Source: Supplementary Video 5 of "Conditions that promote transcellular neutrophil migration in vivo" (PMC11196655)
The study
The authors use 3D intravital confocal microscopy in living, anaesthetised mice to ask by which route neutrophils leave venules, between endothelial cells (paracellular) or through the endothelial cell body (transcellular). They compare omentum and cremaster muscle, in wild-type mice and in mice whose VE-cadherin is replaced by a VE-cadherin-α-catenin fusion.

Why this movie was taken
It is a zoom into a short segment of an omental venule of a wild-type mouse, about 3 h after intraperitoneal IL-1β (50 ng), cut from a larger overview. Red is injected anti-PECAM-1 (CD31) antibody, which marks endothelial junctions. Neutrophils carry LysM-eGFP, but the green channel is left out here, so they are not shown; a companion movie shows the same segment with green. Single panel; scale bar 15 µm. The printed clock runs from 0:08:33 to about 0:16:12 (h:min:s), about 8 min; the legend gives 30 s between images. The small white mark is not explained.

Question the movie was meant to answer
Do the PECAM-1-labelled junctions change while neutrophils extravasate, and if so where, when and for how long?

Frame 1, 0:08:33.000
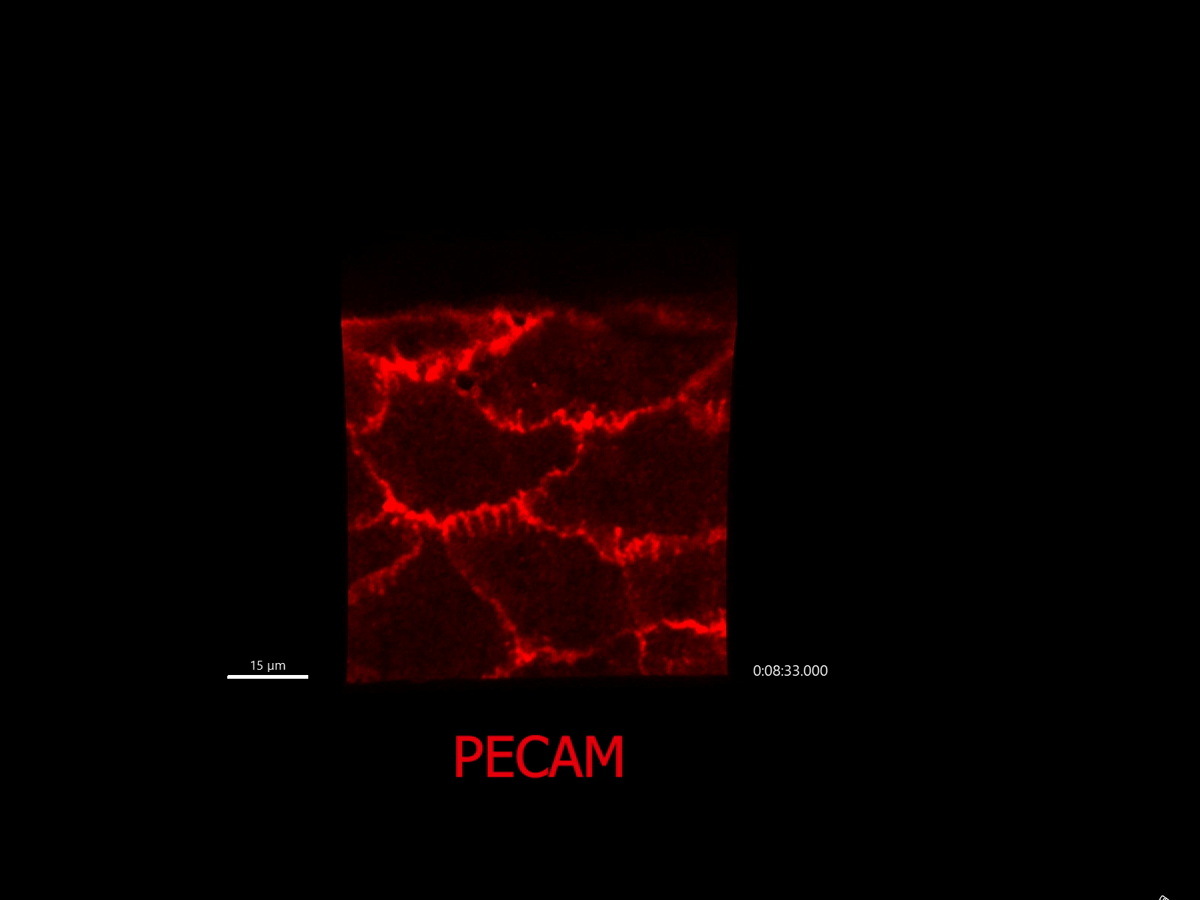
The endothelium lining this omental venule is a single sheet of flat cells. VE-cadherin and PECAM-1 help hold neighbouring cells together, and PECAM-1 on one cell binds PECAM-1 on the next. The antibody therefore traces the cell borders. About 3 h after IL-1β, inflamed endothelium is known to display adhesion molecules and chemokines that make neutrophils stop, crawl and cross. They can pass between cells, where the junction must part and reseal, or through a cell body, leaving the border intact. The experiment asks which borders change during crossing, and for how long.

Most of the network is closed now: PECAM-1 outlines several whole or partial cells with largely unbroken borders. Some borders are thin lines, whereas others carry comb-like teeth, probably where neighbouring cells overlap or interdigitate, or where tension pulls on the junction.

The exception is near the vessel edge, where a round, PECAM-1-poor opening about 3 µm wide, with a dark core of about 2 µm, interrupts a border between its thick and thinner stretches, with faint label along part of its rim. Its place on the border fits a paracellular pore, though a pore through a cell margin beside the junction remains possible. Neutrophils are not shown here, but in the companion movies of the same vessel one lies over this opening. A smaller spot nearby, between two converging bright borders, is no darker than the cell interiors, so it is not evidence of a second pore.

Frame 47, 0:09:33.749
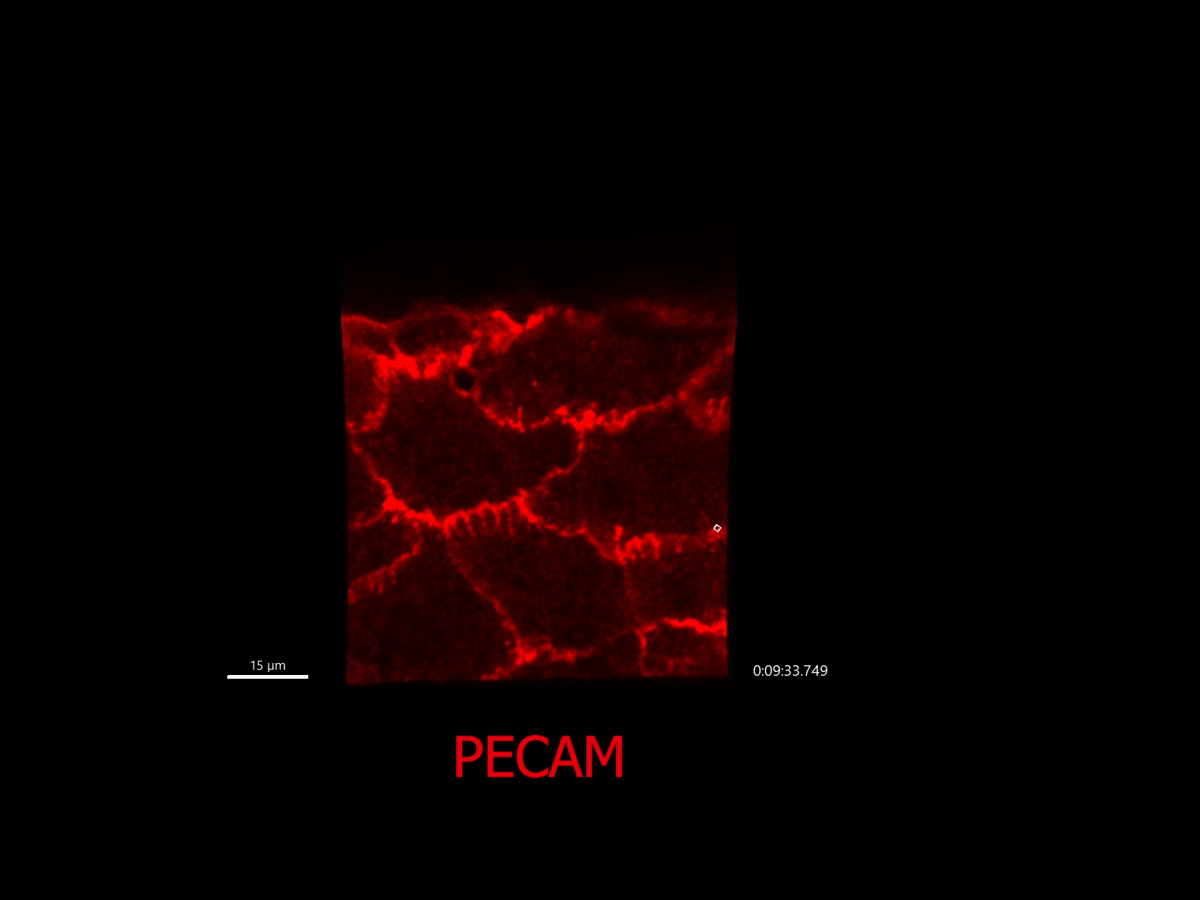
The endothelium widens the larger pore during this minute and keeps it at the same point on the border. Its dark core grows from about 2 to 2.7 µm, and the opening from rim to rim is now about 3–4 µm. PECAM-1 traces more of its rim, linking the hole to the junction on both sides. This strengthens the reading that the two cells part locally and junctional membrane is displaced around the opening, probably by a neutrophil squeezing through: one lies over the pore at this time in the companion movies.

Closer to the vessel edge, the label of the thick border becomes patchier above the pore, and the two converging border arms now form an open V. The interior of that V opens toward the vessel edge rather than being enclosed by junction, so it is probably just the cell surface between two borders on the curved wall.

Elsewhere, borders and even individual comb teeth hold their positions, so the remodelling is local and the sheet as a whole is not loosening.

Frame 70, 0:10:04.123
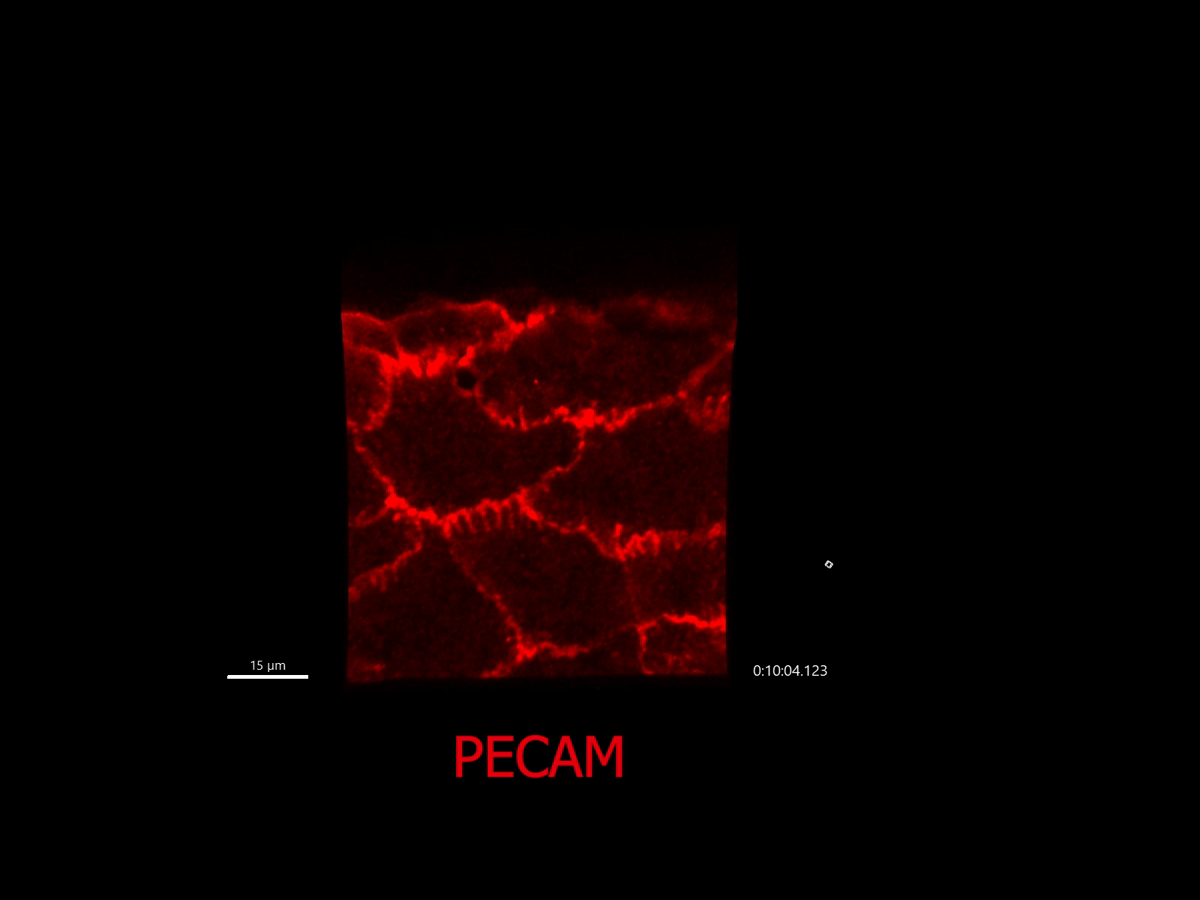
The endothelium still holds the larger pore open, now about 90 s after it was first seen, at the same place on the border and still roughly 3–4 µm wide. Its outline is less round and PECAM-1 along its lower rim is fainter, so the opening is no longer as cleanly ringed. The displaced junctional membrane may be rearranging as a neutrophil moves through, but the pore has not begun to close. A small change in focal depth could also thin the rim.

Nearer the vessel edge, the small cell's outer border now appears as a brighter, more continuous arc, while the patchy label between that arc and the pore has thinned. The curved wall shifting through focus could produce both changes, so they are not good evidence of junction remodelling.

The other borders and their comb teeth keep their pattern, so any remodelling remains confined to the pore.

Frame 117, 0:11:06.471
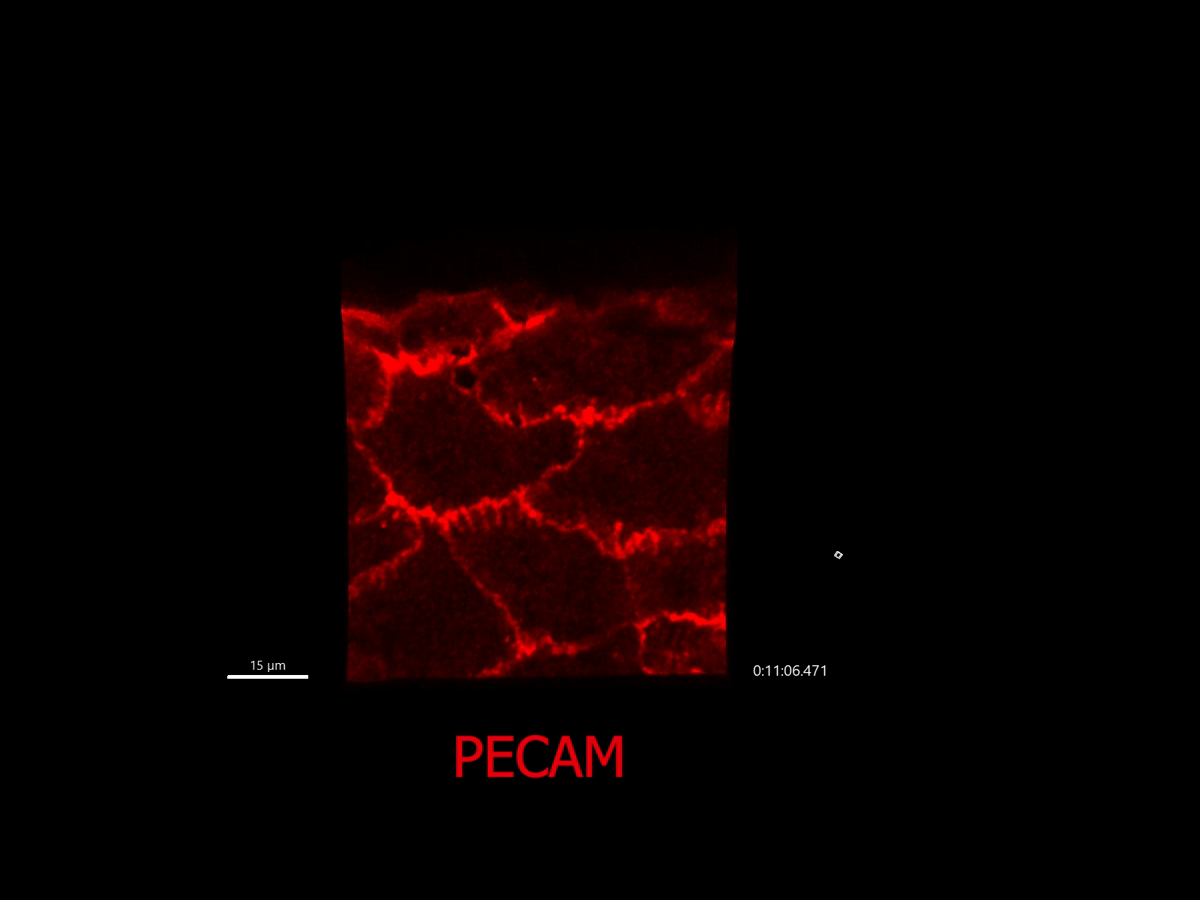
The endothelium is now opening additional gaps along the junction that already holds the large pore. A PECAM-1-poor spot about 1.5–2 µm wide appears by 0:10:34 at the base of a comb tooth, roughly 12 µm along the same border, and is still there at 0:11:06. It is still brighter than the cell interiors, so the junction has only begun to part. A neutrophil sits on this point in the companion movie, so its leading edge is the probable cause. A second small gap has emerged beside the large pore, with a bright strand of junction between them. It could be a new passage or part of the same disturbed site.

The large pore has stayed open for about 2.5 min, and its faint PECAM-1 rim is again traceable. In cultured endothelium, neutrophils following the first one reuse its exit site (PMC8437435), so this clustering may reflect a locally permissive border.

At the vessel edge, the outer arc has faded again, as expected from shifting focus on the curved wall. Borders farther away stay intact.

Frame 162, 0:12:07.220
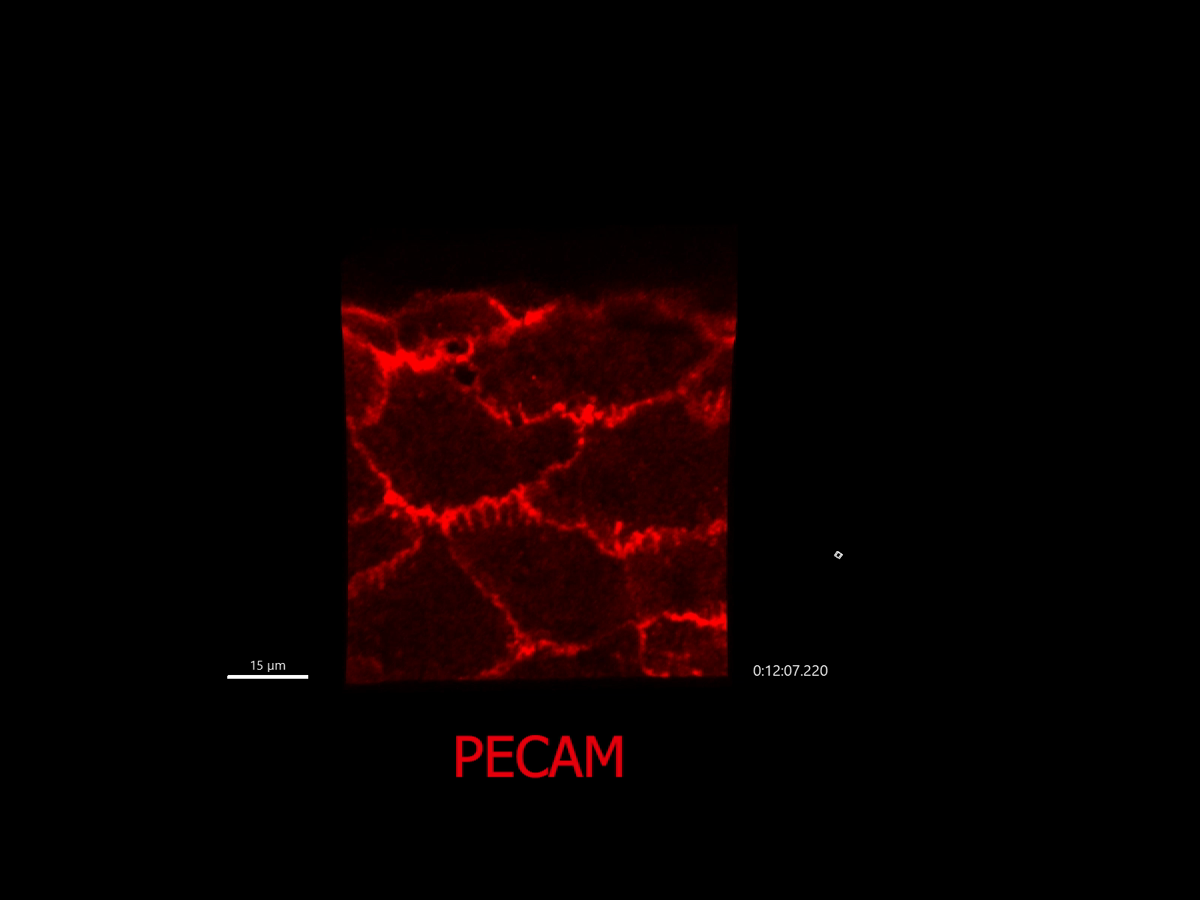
The endothelium is now turning the small gap beside the large pore into a distinct second opening. By 0:11:46 PECAM-1 curves around its far side as a bright hook, and it stays ringed at 0:12:07, about 2–2.5 µm across. A strand of junction still separates it from the large pore. This favours two neighbouring passages over one ragged hole, although a single neutrophil sending protrusions through both, or a fold in the junction, could look the same.

The large pore has now stayed open for about 3.5 min without clear narrowing, its rim thin and partly lost. The third gap, farther along that border, also persists, about 1.5 min after it appeared. It has barely widened, but PECAM-1 beneath it has thinned, so the border there now looks interrupted, as expected if the cells are parting further.

Comb-like borders elsewhere remain intact, so opening is still confined to this disturbed stretch.

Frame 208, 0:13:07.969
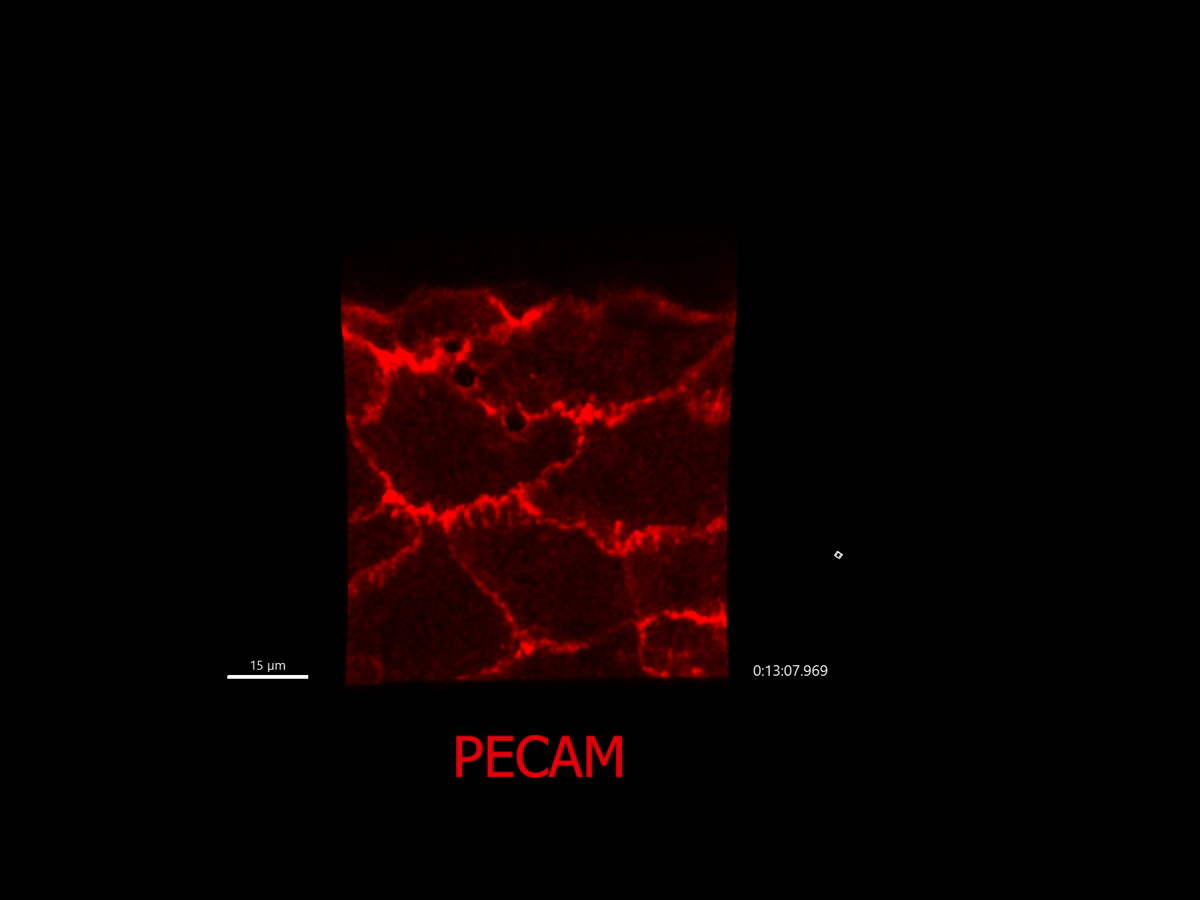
The endothelium has now opened the third gap into a full-sized pore, which fits a neutrophil's bulk following its leading tip through the junction. After about 1.5 min as a small gap, it widens from under 2 µm to roughly 3.5–4 µm between 0:12:07 and 0:12:48, then stays near that size to 0:13:07. Bright PECAM-1 ends flank it on both sides, with no intact border running past it, which favours a paracellular route. The pore bulges into one neighbour, where a faint PECAM-1 arc lies just beyond its rim, perhaps displaced junctional membrane or a raised cell margin.

The large pore matches it in size and remains open after about 4.5 min. Their similar widths suggest a limit set by the squeezed neutrophil and the endothelial rim. The second opening persists but looks slightly smaller and its hook less continuous, too little to call closure. The distant comb-like borders hold.

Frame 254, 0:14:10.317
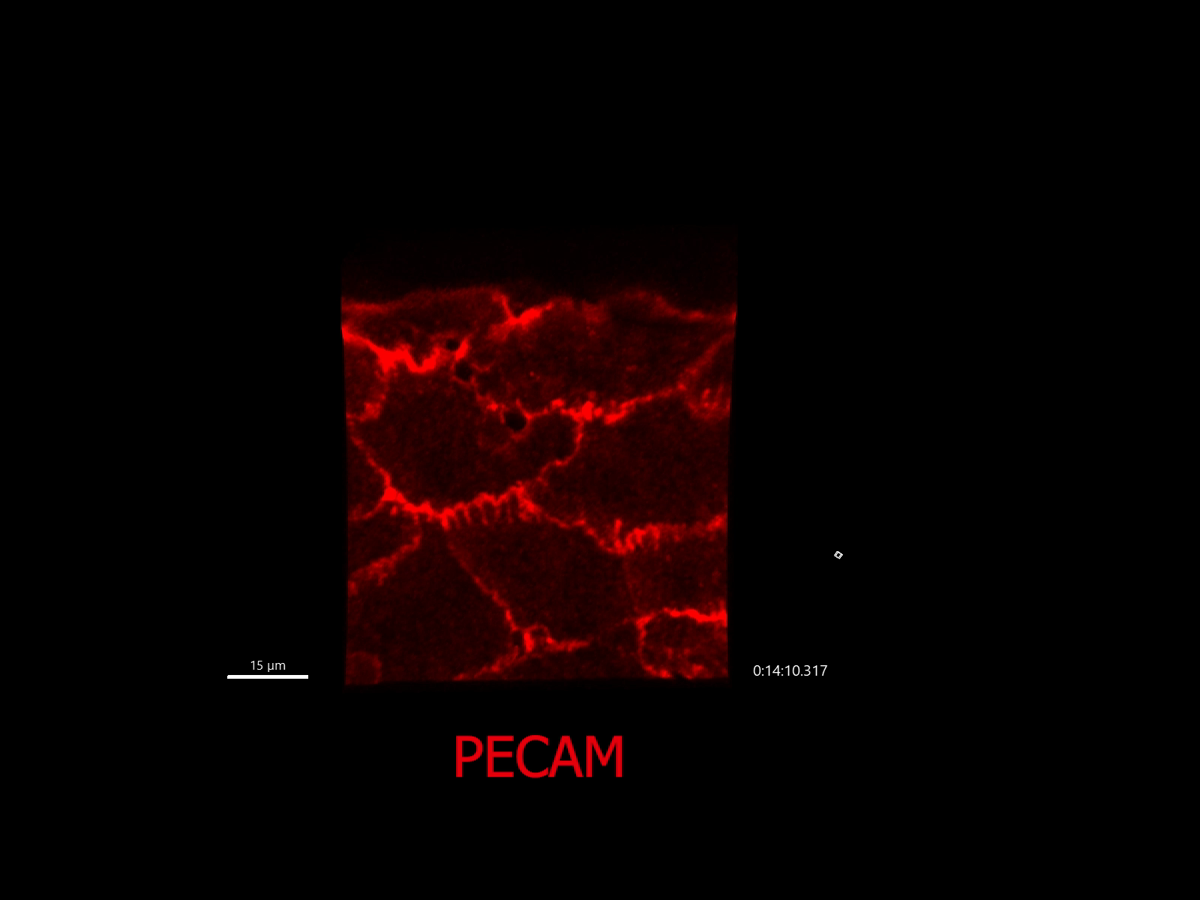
The endothelium may now be starting to close the large pore, after holding it open for more than 5 min. It stays near 4 µm in the image shown until about 0:13:58, then measures closer to 3 µm at 0:13:59 and 0:14:10, with a PECAM-1 strand beside it. Probably a neutrophil is thinning to its tail, although a small focal change could narrow the pore too. The second opening persists at about 2 µm or slightly less.

The third pore remains near 4 µm, so crossing there is probably still under way. The faint PECAM-1 arc beyond it spreads by 0:13:19 into a loop roughly 10 µm across, then holds. In the companion movie a neutrophil bulges from the pore and fills this loop, while its rounded rear still sits at the border. The loop therefore probably marks endothelial membrane raised or displaced around the part of the cell that has already passed, rather than the pore rim.

Far from this border, PECAM-1 at a three-cell corner, which had a faint arc before, bows into a distinct small loop, and by 0:13:59 a narrow gap separates bright junction ends beside it. In the companion movie a neutrophil rests on this corner. The gap is about as dark as the neighbouring cells, so it is probably an early exit site, not yet a pore. Remodelling is therefore no longer confined to one stretch.

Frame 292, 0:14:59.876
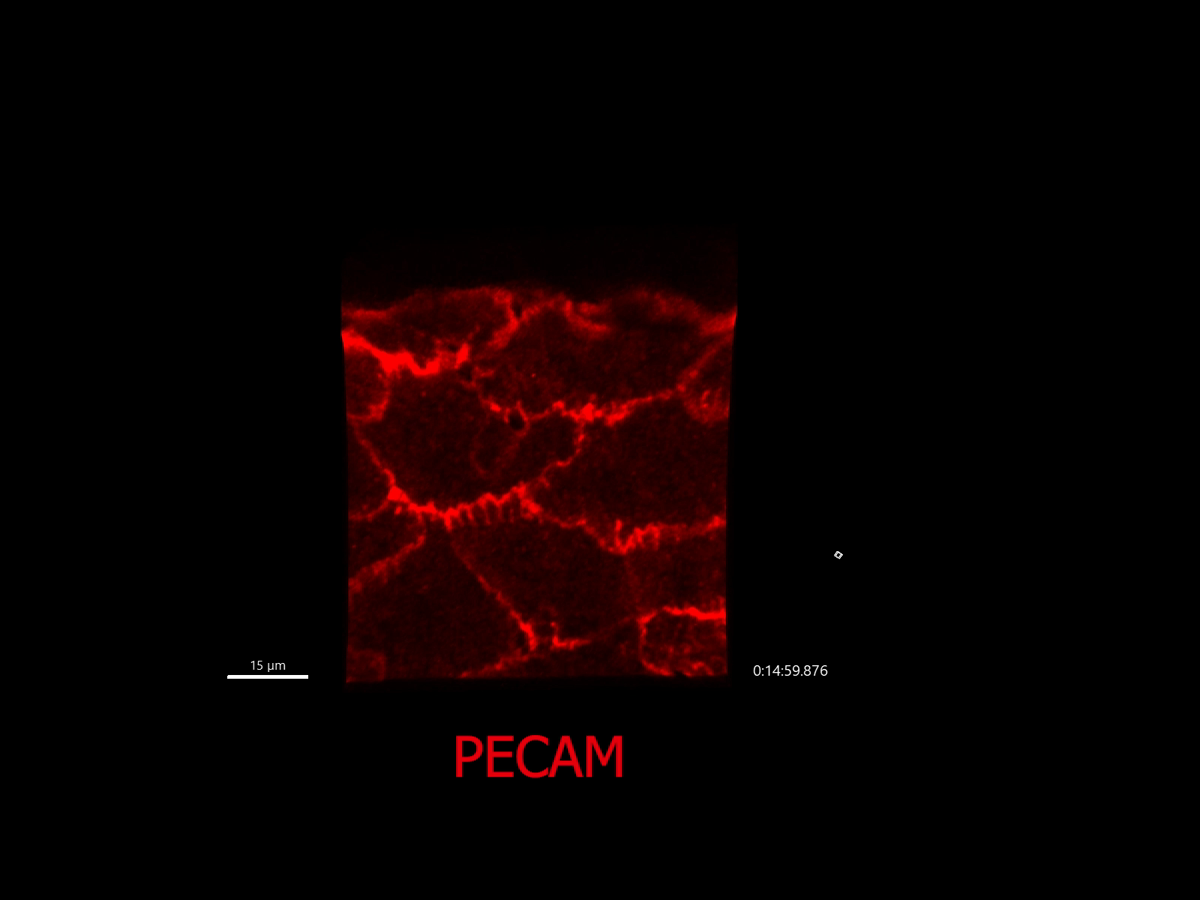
The endothelium is now closing the two neighbouring passages. The large pore had already been narrowing and is about 2–2.5 µm wide in the image still displayed at 0:14:42. One imaging interval later, at 0:14:59, PECAM-1 largely fills the second opening and the large pore is only a dim gap. After more than 6 min open, its final closure took no longer than about 30 s, probably as a neutrophil's tail cleared and the rim contracted; in cultured endothelium, RhoA-driven contraction narrows such pores behind the leukocyte (PMC4737874). The border there is not yet continuous, and a depth shift could exaggerate the closure.

The third pore is still open, but narrower at about 3 µm. Its faint PECAM-1 loop has lengthened into a tongue reaching roughly 10 µm from the pore. In the companion movie a neutrophil fills the tongue and remains connected to the pore. It has probably pushed most of its body beneath the neighbouring cell and is lifting the membrane above it.

At the distant corner, the endothelium opens a fourth pore. A slit about 1.5 µm wide, darker than the cell interiors, lies beside a bright junction strand, while the small PECAM-1 loop next to it has broken up. A neutrophil straddles the corner in the companion movie, partly over the slit and partly within the loop, so this too looks like an exit.

